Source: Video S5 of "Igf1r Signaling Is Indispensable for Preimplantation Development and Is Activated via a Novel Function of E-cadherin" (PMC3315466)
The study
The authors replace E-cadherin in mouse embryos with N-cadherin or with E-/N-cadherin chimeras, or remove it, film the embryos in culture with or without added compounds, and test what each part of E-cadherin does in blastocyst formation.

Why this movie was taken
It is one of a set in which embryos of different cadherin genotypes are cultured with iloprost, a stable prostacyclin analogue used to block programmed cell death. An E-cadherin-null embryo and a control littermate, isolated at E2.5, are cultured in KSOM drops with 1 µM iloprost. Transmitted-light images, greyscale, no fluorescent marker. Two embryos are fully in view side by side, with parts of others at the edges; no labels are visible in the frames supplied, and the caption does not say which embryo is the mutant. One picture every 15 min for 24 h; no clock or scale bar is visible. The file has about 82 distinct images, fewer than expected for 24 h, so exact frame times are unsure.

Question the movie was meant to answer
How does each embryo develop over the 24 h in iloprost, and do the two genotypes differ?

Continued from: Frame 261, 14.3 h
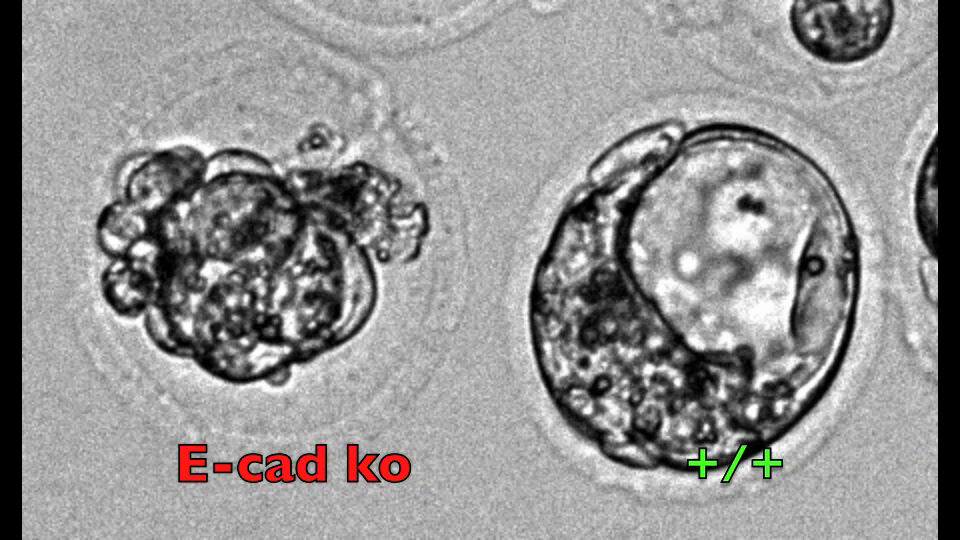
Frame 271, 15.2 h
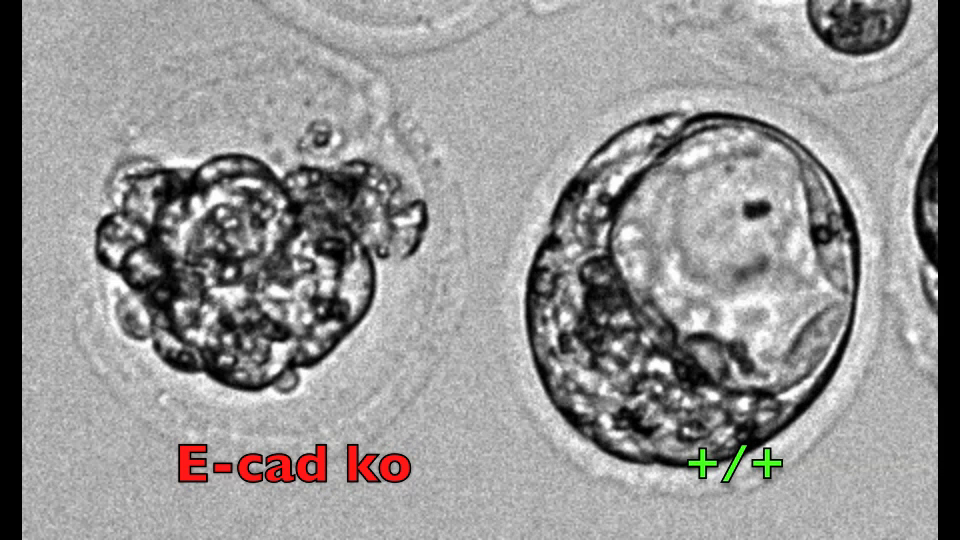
A wild-type trophectoderm cell may have divided without breaking the seal. The single lens bulging from the outer wall at 14.3 h becomes two by 14.7 h, with the cavity reaching between them as in a cleavage furrow; by 15.2 h both have flattened against the wall, with a narrow wedge of cavity between them. Separation within one picture interval suits cytokinesis, and the side-by-side placement would add a cell to the epithelium. However, the band that became this lens had bulged from the wall for more than an hour, long for mitotic rounding, so without a nuclear marker two overlapping cells coming apart remain about as likely. The cavity keeps expanding meanwhile, and the upper excluded body is pressed almost flush with the embryo's outline, so junctions evidently held.

The null's upper sphere loses its sharp border into the granular mass, while its side spheres regroup and a pale one emerges below them. Clefts persist, and no shared lumen opens.

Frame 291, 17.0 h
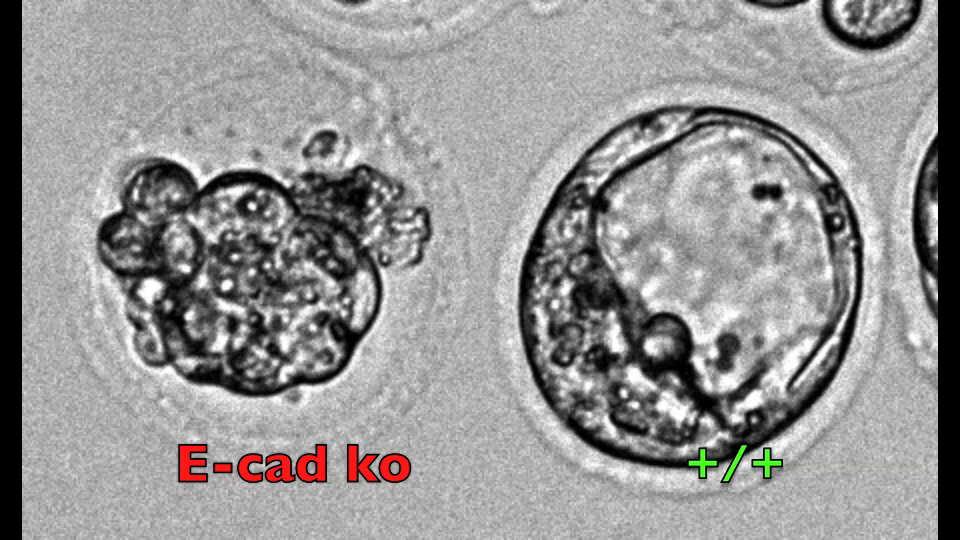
The wild-type trophectoderm keeps filling the blastocoel, and by 17.0 h the embryo has regained the profile it had before the collapse, so refilling took several hours against one picture interval for the loss. Away from the inner cells, the upper of the two lenses flattens into a narrow rim by 16.5 h. Nearer the inner cells, the wall instead parts into two layers around a bright gap that widens by 17.0 h, perhaps fluid between overlapping cells or a cell lifting into the cavity; the outermost layer stays unbroken. On the inner cells, the low dome rounds up by 16.1 h into a smooth sphere that is still attached at 17.0 h. This lasts longer than an ordinary bleb, so it is probably a vacuole, a non-retracting bleb or a rounded cell being excluded into the cavity; without markers I cannot choose. A nearby blurred body sharpens into two dark lobes, probably debris shifting into focus.

The null's side cells round into three smoother spheres, while the central mass looks evenly granular at 16.1 h, then shows separate lobes again. A small bright gap or vacuole appears below the side spheres by 16.7 h and persists without expanding. Cortical tension still seems to outweigh adhesion: the cells remain largely intact, but no shared lumen opens.

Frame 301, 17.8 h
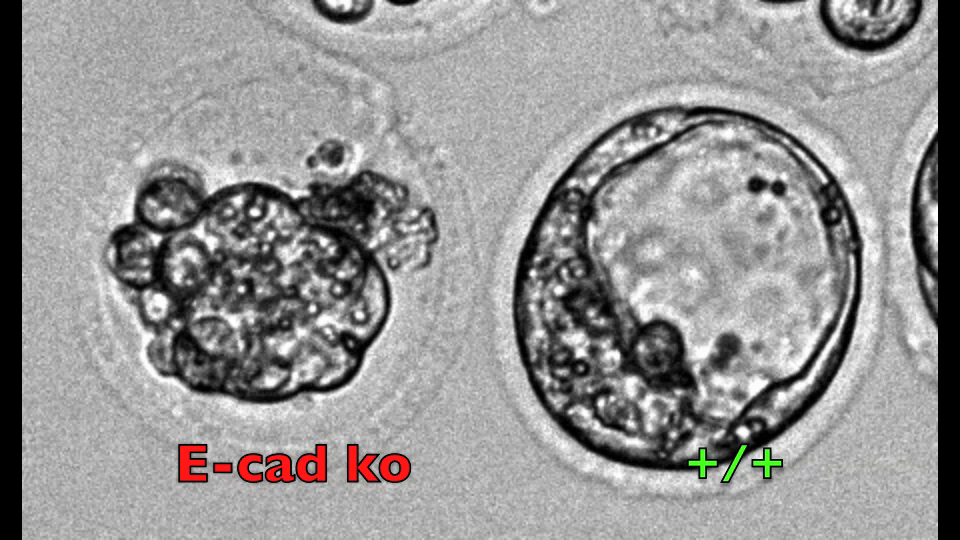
The null's central cells tighten into a smoother cluster, and its margin now takes in one of the three side spheres. That inner sphere lies beside the mass at 17.0 h and within its dark outline by 17.8 h, while the other two stay outside. Residual adhesion and cortical contraction could draw a neighbour in like this, though overlap in depth could mimic it. In the lower lobe, a pale oval emerges against a darker crescent, probably one cell wrapping another or a vacuole. The bright gap below the side spheres becomes a small rimmed sphere, so it was probably a cell fragment or vesicle. Scalloped edges persist, and no shared lumen opens.

The wild-type blastocoel stays full and the outline broadens very slightly. Near the inner cells, the split outer wall closes into one tapered wedge, probably trophectoderm cells settling together or coming into profile. The attached sphere loses its bright centre and looks granular, which favours a cell over a clear vacuole, although focus could contribute.

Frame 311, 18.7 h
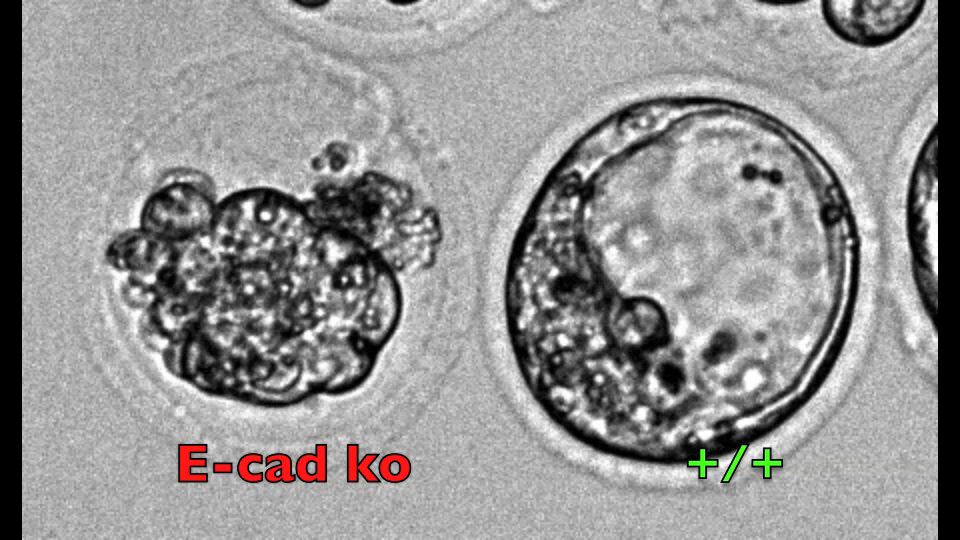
The wild-type trophectoderm is stretching to line a still-full blastocoel. The wedge of outer wall near the inner cells thins at 18.3 h and is a narrow rim by 18.7 h, with no loss of embryo size, as expected if thick or recently rounded cells are flattening under pressure. Dark material beneath the attached sphere narrows to a stalk, then lies apart as a compact round body, possibly a fragment shed by a dying cell, although refocusing could also separate them. The sphere darkens further at 18.3 h, then regains a bright interior by 18.7 h without shrinking. A reversible change like this suits a shift in focus better than condensation of a dying cell, and its granular look at 17.8 h was weak evidence for a cell over a vacuole.

The null's inner side sphere loses its outline into the granular mass, suggesting that its incorporation continues, although overlap remains possible. Of the two spheres left outside, one stays round while the other becomes irregular and knobbly, perhaps blebbing or deteriorating. The rimmed vesicle below them gives way to small granular lobes. The marginal crescent widens again, but no shared lumen opens: cells cluster without sealing.

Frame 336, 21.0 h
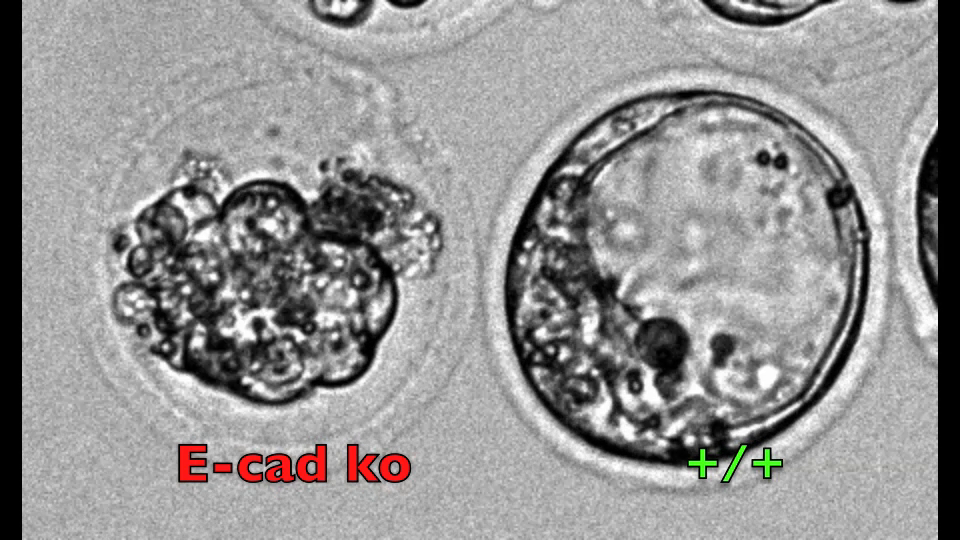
The null's outer cells are now breaking into smaller pieces, and its cluster is loosening. Of the two side spheres, the one already knobbly at 18.7 h gives way to several small spheres by 21.0 h, while the rounder one acquires a clear lobe from 19.2 h that stays beside a dimmer, rounded part, with a granular patch collecting beyond them; more small bodies line that margin. This is probably fragmentation of dying or heavily blebbing cells, so iloprost may not protect every cell, although no death marker confirms it. The upper cell rounds into a distinct sphere again and bright gaps open in the central mass, so the tightening at 17.8 h did not last. No shared lumen forms.

The wild-type trophectoderm holds its seal, and the embryo expands by about 6% in profile. The sphere on the inner cells stays clear until about 20.1 h, then darkens by 20.5 h and shifts slightly away, with a thin tether between. Nearby dark bodies fragment and regroup. A dying cell condensing or being extruded is possible, but the sphere does not shrink abruptly and it darkened and cleared once before, at 18.3–18.7 h, so a shift in depth explains it at least as well.

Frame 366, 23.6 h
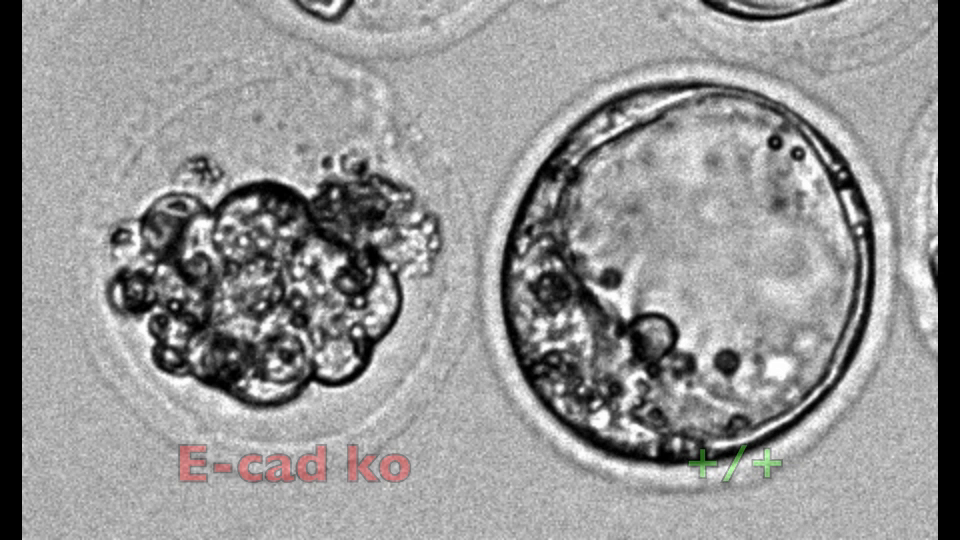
The wild-type trophectoderm ends the movie sealed and under pressure: the embryo widens by about 5% in profile against the zona, with no further collapse, and is now about 16% larger in profile than before its collapse. The inner cells draw into a smoother-edged crescent along the cavity. A dark knob at their margin rounds up from 21.9 h and stands free in profile by 22.8 h, probably a fragment or small cell shed into the blastocoel. The darkened sphere regains a clear interior and sharp rim from 21.9 h, so it was not condensing for good; refocusing or a fluid-filled, non-retracting bleb fits best.

The null's cells still cluster without sealing. A clear lobe bulges from the lower margin by 21.4 h and turns granular by 23.6 h, while the central gaps close without becoming a lumen. Dark, compact spheres stand out at the margins, possibly dying cells. Most of the cluster nevertheless persists in iloprost, so cell survival, whether or not iloprost improved it, did not let this embryo build a working trophectoderm epithelium without E-cadherin.

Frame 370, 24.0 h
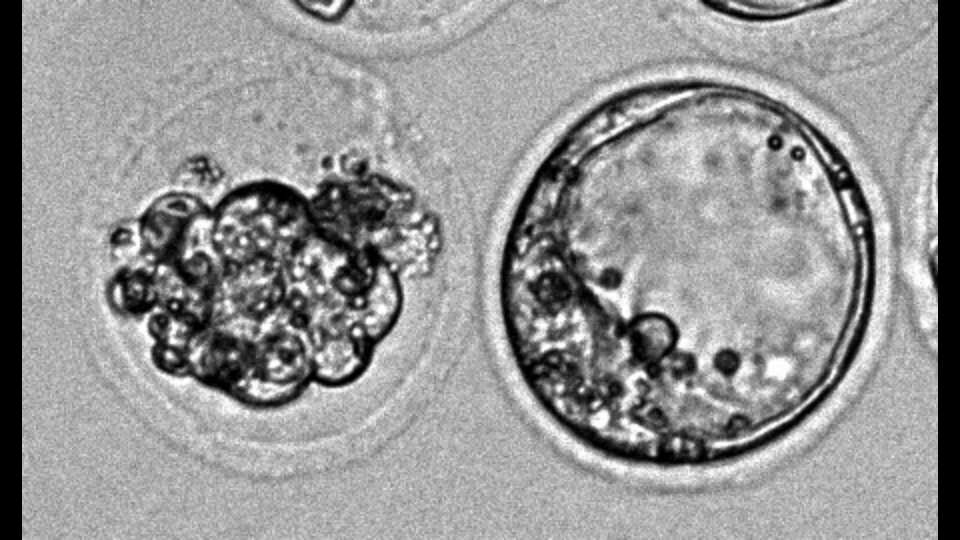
Neither embryo changes over this interval: every cell, cleft and fragment keeps its place. Because the null's cells have moved between every earlier pair of pictures, such complete stillness is the last picture being held, so it does not show that blebbing or pumping has stopped.

The end state stands. The wild-type trophectoderm encloses a full blastocoel under a thin, unbroken wall, with the inner cells gathered in a crescent. The null remains a lobed cluster with fragments at its margin and no shared lumen, as expected if its cells cannot seal junctions and hold fluid between them.

These images cannot show cell fate. In other work, embryos lacking E-cadherin have disorganised epithelial polarity yet an excess of cells with trophectoderm fate, so the null here may contain trophectoderm-like cells that cannot form an epithelium. Without an untreated null, the movie also cannot show how much iloprost improved survival.

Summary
A blastocyst forms when outer cells seal into trophectoderm. From other work, E-cadherin supports cohesion and junction assembly, while Na+/K+-ATPase moves ions inward and water follows (PMC3162003). The wild-type embryo behaves as this predicts. Its cells share a smooth outline at 0 h, and its blastocoel grows steadily, from about a third of the profile at 2.2 h to 44% at 9.8 h. By the next picture (10.3 h) it has lost half its cavity area and the embryo a quarter of its profile. It refills without pause, regains its former size by about 17 h and ends about 16% larger in profile. One outer cell may divide around 14.7 h without loss of the seal. By 24 h a thin wall encloses a large cavity, with the inner cells in a crescent.

The null starts as rounded, cleft blastomeres. Its cells slide, overlap and bleb, drawing together around 6–9 h and 17–18 h but loosening again each time. Cortical tension probably outweighs residual adhesion. A few edge cells turn ragged and granular from 1.3 h and others fragment by 21.0 h, yet most of the cluster persists, without a shared cavity.

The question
The movie answers this clearly for these two embryos, which frame labels identify. In iloprost, the wild type forms and expands a blastocoel (1.1, 6.2, 17.0 and 24.0 h) and recovers after collapse (10.3–17.0 h). The null stays a lobed cluster with no shared lumen (0, 12.5 and 24.0 h), although its cells change position throughout. Persisting, moving cells are therefore not enough to build a working trophectoderm here. In companion movies, embryos with N-cadherin or a chimera in place of E-cadherin do cavitate in iloprost, so the drug does not itself prevent it.

It answers only partly why. There is one embryo per genotype, no untreated null and no death or lineage marker, so iloprost's effect and cell fate remain unknown. The null was already abnormal at 0 h, so the onset of the defect was missed. The file holds only 54 different pictures, which at one per 15 min would span about 13 h; the hours given may be nearly twice too long, though the order of events is not affected.

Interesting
1. The null carries clear marginal crescents and bubbles, some lasting hours (6.2–13.4 h). Its cells may still move fluid but trap it within or beneath single cells. Fluid accumulation can be cell-autonomous: single-celled mouse embryos swell through large vacuoles, and vacuoles are reported in embryos with defective adhesion (PMC8096435). Persistent blebs are an alternative, and confidence is low. Membrane and fluid dyes, ouabain, and staining for ZO-1 and apical markers would test this.

2. The wild-type blastocoel collapses between two pictures and refills over many, so a brief leak probably reseals. A control in a companion iloprost movie does the same. I am confident of the volume loss, but not of its trigger. Fluorescent dextran outside the embryo, with membrane and nuclear reporters, would show where it opens and whether division precedes it.

3. A smooth sphere stays on the wild-type inner cells from 16.1 h to the end, darkening and clearing twice without abrupt shrinkage, while dark bodies collect in the cavity. It is probably a non-retracting bleb or vacuole passing through focus. The dark bodies may be shed dying cells, as about a tenth of apoptotic cells in mouse blastocysts are extruded (PMC8085119). Confidence is low. Nuclear, membrane and caspase reporters, with and without iloprost, would distinguish them.

